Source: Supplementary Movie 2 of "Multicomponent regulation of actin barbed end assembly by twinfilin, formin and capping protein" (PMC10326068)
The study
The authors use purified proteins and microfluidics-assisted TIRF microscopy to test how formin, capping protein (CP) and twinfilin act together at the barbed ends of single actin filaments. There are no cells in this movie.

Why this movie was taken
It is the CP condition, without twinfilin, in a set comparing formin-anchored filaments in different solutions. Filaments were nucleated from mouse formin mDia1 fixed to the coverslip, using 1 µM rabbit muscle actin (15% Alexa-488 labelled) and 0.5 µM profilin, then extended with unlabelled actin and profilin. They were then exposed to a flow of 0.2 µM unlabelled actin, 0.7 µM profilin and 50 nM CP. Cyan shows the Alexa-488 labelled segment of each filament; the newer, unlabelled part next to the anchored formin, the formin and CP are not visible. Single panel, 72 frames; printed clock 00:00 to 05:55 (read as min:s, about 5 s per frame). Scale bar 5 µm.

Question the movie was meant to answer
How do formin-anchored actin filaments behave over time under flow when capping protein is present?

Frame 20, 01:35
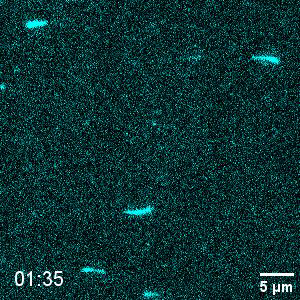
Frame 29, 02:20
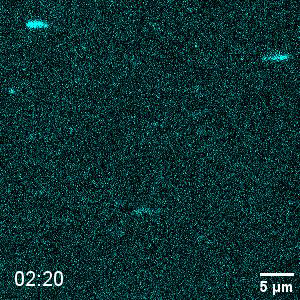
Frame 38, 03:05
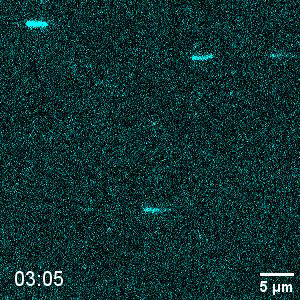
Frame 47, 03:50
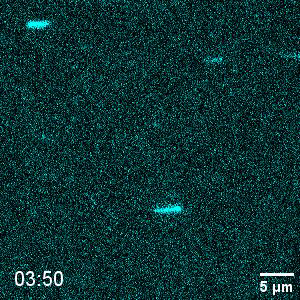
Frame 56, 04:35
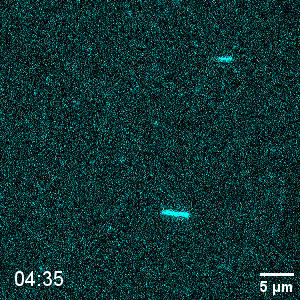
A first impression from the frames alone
The one reversible stall coincides with the upstream filament's pointed end reaching its neighbour's anchor. Seen: both filaments lie on almost the same flow line. The downstream one's anchor should be where its labelled segment began before 00:35. By 02:40-03:05 the upstream filament's pointed end has come to within roughly half a micrometre of that place, and this is when it stalls. The farthest filament also makes no clear progress from about 02:50 to 03:05, while the longest filament's former neighbour keeps advancing. Both then move on. Inference: the stall may be a filament-filament or filament-formin contact, with formin storing slack that flow later pulls out. This gives a specific cause for the lost distance being regained, and it competes with CP joining and leaving mDia1.

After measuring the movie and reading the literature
Pause near a neighbour may be coincidence
One growing actin filament really did pause for about 45 seconds with its tip beside its neighbour's anchor, but pauses of similar depth occur in 3 of 8 filaments with no visible neighbour, and a similar crossing in the control movie caused no delay, so contact is not needed to explain it, though it is not excluded.

What cannot be tested comes first. The three movies hold three crossings of a tip and a neighbour's anchor: one stall (here), one without delay (Movie 1) and one unusable (Movie 3). Capping protein and empty formins are invisible. No cause can be shown.

Each filament grows from a formin fixed to the glass, so its glowing segment is pushed downstream as unlabelled actin is added behind it. The first reader saw one filament pause as its pointed end approached the neighbour's anchor.

The geometry is right. The filaments share a line to within about a pixel and the anchor lies at x=214.5. From about 02:40 to 03:25 the upstream tip sits 0 to 0.4 µm short of it. Steady growth with white tracking noise rarely gives so flat a stretch (p=0.005), and another filament keeps moving.

Other parts fail or weaken. The same filament slows earlier, about 2 µm from the anchor, though less strongly and near a faint spot 6 px off its line. The neighbour's pause is within noise. The lost distance is regained only with one baseline, although the loss is smaller than in two other stalls.

Contact is not needed. Among 8 filaments outside crossing pairs, 3 stall as deeply, two of them among six in the movie without capping protein. Five do not. In Movie 1 the upstream tip passes its neighbour's anchor without slowing, but it may miss by one to two pixels. Against my reading, the Movie 3 pair slows after its tip reaches the anchor region; a bright fixed spot there corrupts the tracking.

Slack stored as a single arch is disfavoured. It would tilt the segment by about 25 degrees; synthetic rods at that tilt are read correctly, while the filament shows -5 to +7 degrees in five readable frames. Several small bends remain untested.

The likeliest reading is an ordinary pause, about 80% as a family: brief capping, sticking or photodamage, or fluctuation. Capping pauses are reported in the source and in PMC4660058 and PMC4660045; PMC5969902 excluded filaments that appeared to stall. A 149 s mean complex lifetime is longer than this pause. Contact keeps about 12%. Only that contact idea would be new, and it rests on one event.

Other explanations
(1) Tip-anchor contact with slack stored by the formin, about 12%. For: location; possible slowing in Movie 3. Against: no slowing in Movie 1, where the tip runs at y 247.6 and the neighbour's early segment at about 248.5, a miss of roughly 1-2 px, similar to but larger than the 0.6 px here. Storing 0.5 µm in an 8.8 µm filament as one arch needs about 1.3 µm (9 px) of bow and about 25 degrees of end tilt. Test check: synthetic rods tilted 25 degrees, placed in this movie's background, read 23-24 +/- 2-5 degrees. A reads -5 to +7 degrees in the five readable frames of the plateau (33, 35, 36, 38, 42). Single-arch slack is therefore disfavoured; several small bends are untested. The contact itself could also hold the tip without slack if growth slowed; untested.
(2) CP joining and leaving mDia1, about 40%. For: CP is present; such pauses are established. Against: CP is invisible here; mean complex lifetime without twinfilin is 149 s, longer than about 45 s, though the paper's histogram includes short ones; deep stalls occur without CP in 2 of 6 isolated Movie 1 filaments.
(3) Sticking, photodamage or fluctuation, about 40%. For: those CP-free stalls. Against: at the two Movie 1 stalls no surface spot is seen, so sticking is itself unproved.
(4) Tracking noise alone, about 5%: p=0.005 under white jitter, but jitter here may be correlated. (5) Flow or stage drift, about 3%: C keeps moving.

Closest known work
Nearest: PMC4660058, opened by keyword passages: anchored mDia1 filaments under flow pause on CP binding and resume when CP leaves. Same assay and pause; no neighbour contact in the passages read.
PMC4660045, opened by keyword passages: labelled CP and mDia1 show the reversible pause; without CP most filaments grow steadily, and an occasional one stops, possibly from photodamage.
PMC5969902, opened by keyword passages: Methods exclude filaments that seem to stick, that appear to stall on anchored formins, or that overlap others. Same nuisance, no cause given.
PMC10326068, source, opened.
PMC5698482, abstract only: mDia1 responds to stretching force and torque.
Left as new: only the untested idea that a tip is held at another filament's anchor.

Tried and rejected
Missing tests, said first: no movie here has enough crossings to ask whether stalls cluster at them (1 stall, 1 no stall, 1 unusable); CP and empty formins are invisible.
Free two-edge fits fail when part of a segment leaves the TIRF layer; replaced by a fixed-length matched filter, which does detect the visible Movie 3 y139 stall. Movie 3 crossing set aside: a fixed bright spot at x about 191 captures the fit. Regained distance rejected as baseline-dependent. By the same offset measure two other stalls lose distance for good: Movie 1 y190 right -8.7 px and Movie 3 y139 left -11.2 px; A's -0.9 or -4.4 px is smaller, which leaves partial recovery possible. Movie 4 not opened: single-filament multicolour assay.

